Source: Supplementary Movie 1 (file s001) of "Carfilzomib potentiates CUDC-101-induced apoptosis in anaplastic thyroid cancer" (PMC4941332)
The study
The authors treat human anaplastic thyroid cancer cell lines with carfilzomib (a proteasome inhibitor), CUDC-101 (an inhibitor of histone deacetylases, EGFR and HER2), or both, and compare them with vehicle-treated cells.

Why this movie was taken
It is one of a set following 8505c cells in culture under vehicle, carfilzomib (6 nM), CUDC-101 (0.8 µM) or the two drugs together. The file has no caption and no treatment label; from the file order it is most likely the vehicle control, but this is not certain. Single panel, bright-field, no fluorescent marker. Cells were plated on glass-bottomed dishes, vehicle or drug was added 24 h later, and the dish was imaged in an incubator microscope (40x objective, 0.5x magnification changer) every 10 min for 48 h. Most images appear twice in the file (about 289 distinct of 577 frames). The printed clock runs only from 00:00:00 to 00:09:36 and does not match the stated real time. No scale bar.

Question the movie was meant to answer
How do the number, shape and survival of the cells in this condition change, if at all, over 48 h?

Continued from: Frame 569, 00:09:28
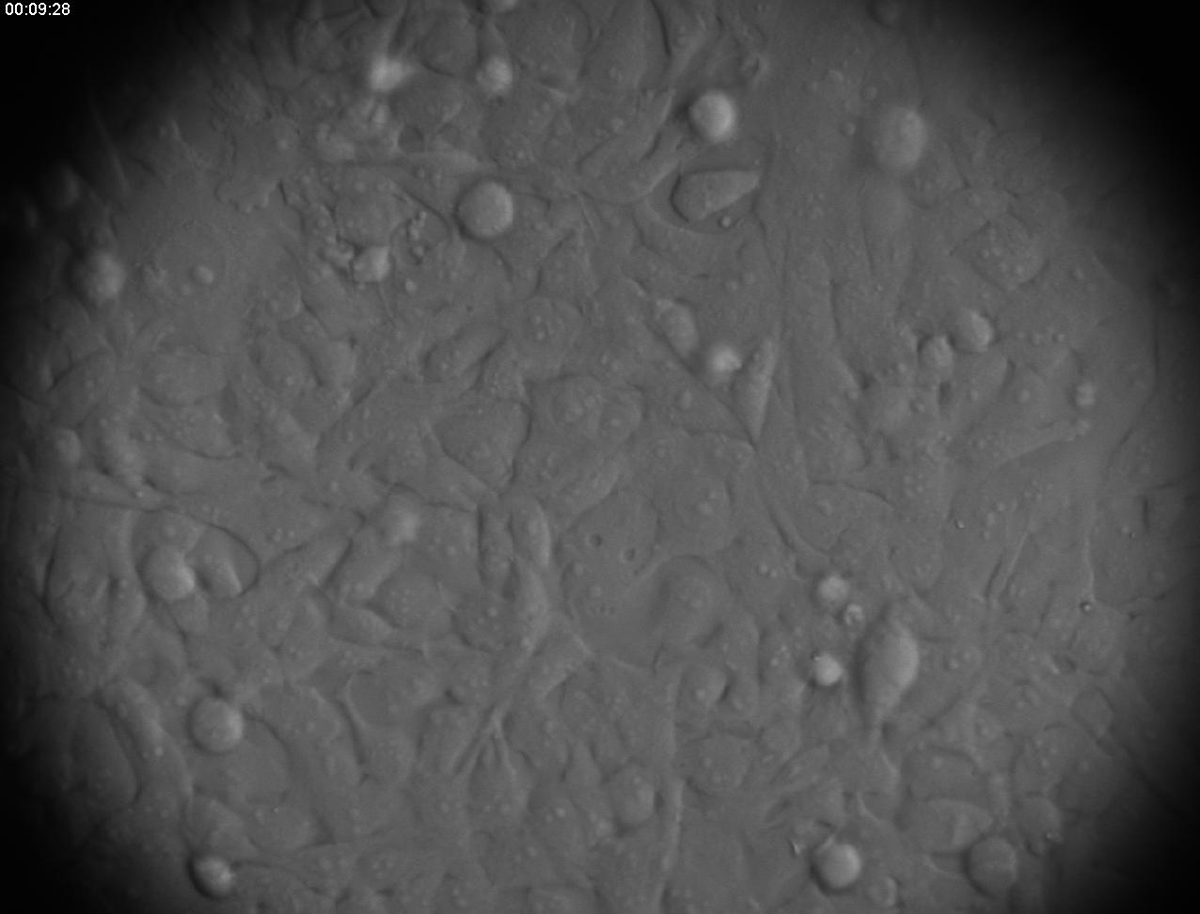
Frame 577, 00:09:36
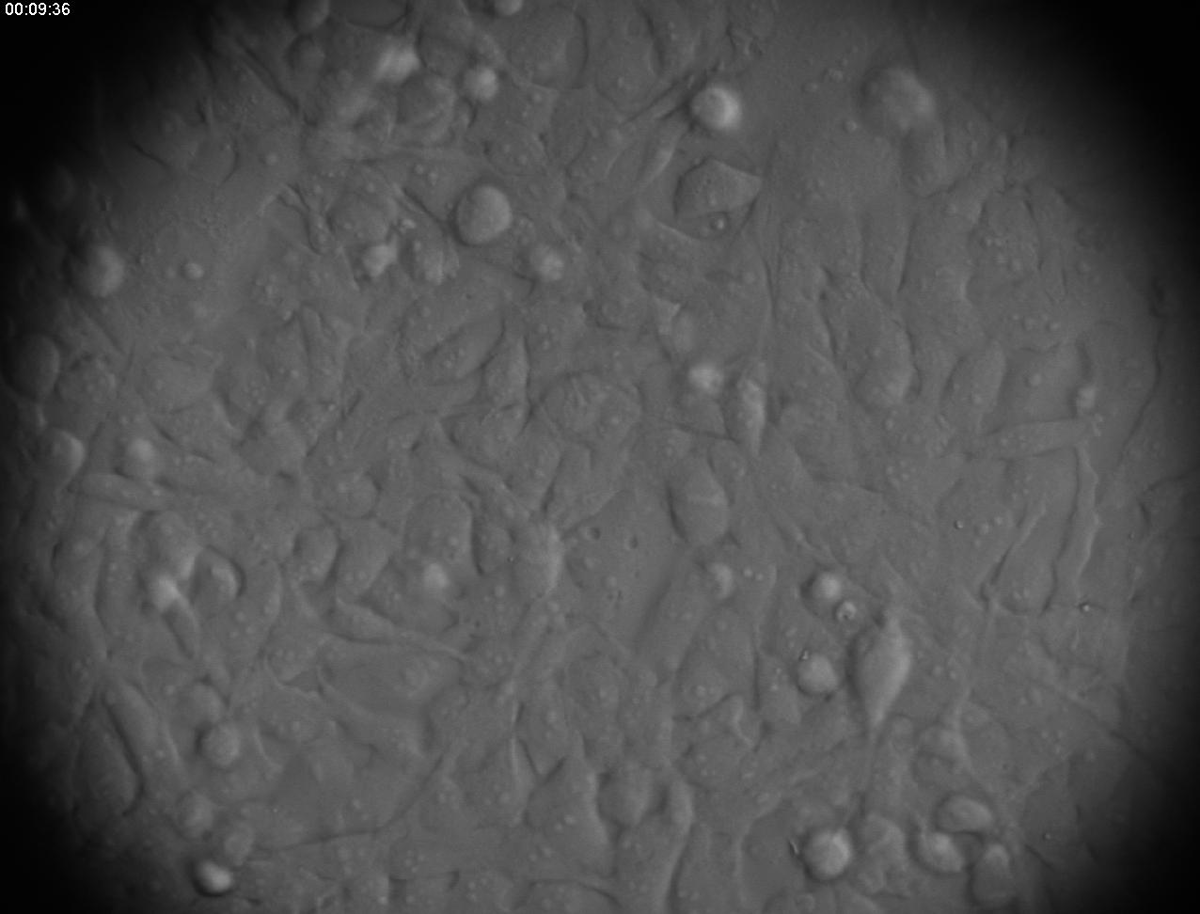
The sheet is still dividing as the recording ends at about 48 h. Over the last 40 min, the fresh pair near the right margin sinks into the monolayer within about 20 min. At lower right, a cell rounds up and splits, and the lower-left round cell becomes a pair too. Right of the vacuolated cell, a flat cell contracts into an oval crossed by a midline line, probably a metaphase plate or early furrow.

The cell near the top ends unsplit after about 26 h of rounding and still has not broken up, so its loss of adhesion has not led to visible death. The one at upper left remains unsplit after just over 2 h, and its fate stays open. Small raised bodies drift across the sheet, probably detached dying cells or fragments. Beside the ring-like body, the lower bright body is now larger and paler, which could be swelling of a dying cell, so its breakdown is less certain than I suggested.

Overall, cells multiply from loose patches to near confluence, become smaller and more crowded, and lose only scattered members, fitting vehicle without proving it.

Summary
These 8505c cells run a repeated cycle: each spreads by actin-driven protrusion, pulls in and rounds, divides, and its daughters re-adhere. Most divisions take about 20-40 min from rounding or midline band to a pair, and most daughters flatten within an hour, implying working spindles, mitotic exit and adhesion recovery. Cells cover about 60% of the well-lit glass at the start, about 90% by 16 h and nearly all by 40 h, as divisions, migration and spreading join the patches; contraction keeps opening gaps that neighbours close. Division continues through 37-48 h while cells become smaller. Very large cells are frequent: several divide cleanly, two furrow only after hours of rounding and probably fail to separate, and two divisions yield three bodies. One small cell fragments by about 10 h and its beads are gathered by a neighbour. Clear deaths stay scattered, mostly late. Some long-rounded cells recover.

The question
Cell number clearly rises: loose patches (00:00:00) become joined groups (00:02:50), a near-continuous sheet (00:04:02 to 00:06:26) and a packed monolayer (00:09:36). I did not count every cell. Shape shifts from broad and ruffled to smaller, tapered or polygonal, mainly as crowding increases. Survival is high: divisions outnumber visible deaths, although detached cells may leave view. Among the study's four unlabelled movies, this one fills the glass earliest and most completely; two others keep more open glass at 48 h, and one ends with nearly all cells rounded or broken up. That supports vehicle here, but starting densities differ and no label confirms it.

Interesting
1. Large cells have irregular mitoses without any visible mass death. One rounds for about 2.4 h and another for over 4 h before a furrow that largely closes again; others split within an hour, and two cells divide in three (00:03:16 and 00:07:10). Polyploidy with extra centrosomes is plausible (moderate confidence; in other cells unclustered centrosomes cause multipolar division, PMC6422193). Test with H2B and centrin live imaging and DNA content.

2. Prolonged rounding has several meanings. One cell stays round for about 26 h and shows nucleoli for many of those hours, so it is not in mitosis; one respreads after nearly 10 h; one blebs and dies after about 7 h; an early one shrinks after about 30 h. Weak adhesion explains the first best (moderate confidence). Test with phospho-histone H3, live caspase-3/7 and membrane-integrity dyes, and replating.

3. Neighbours appear to clear dead cells. Beads of a fragmented cell are drawn onto or into an advancing cell within about 25 min and stay there for hours, and a later remnant sinks into a cell that then divides. Engulfment is plausible, but surface sticking is not excluded. Test with pH-sensitive dyes on dying cells and a membrane marker.

4. Division persists near confluence, suggesting weak contact inhibition, perhaps helped by BRAF V600E signalling; the cause is a guess, and a slower rate is not excluded. Test EdU uptake and YAP localisation across densities, with and without a BRAF or MEK inhibitor.

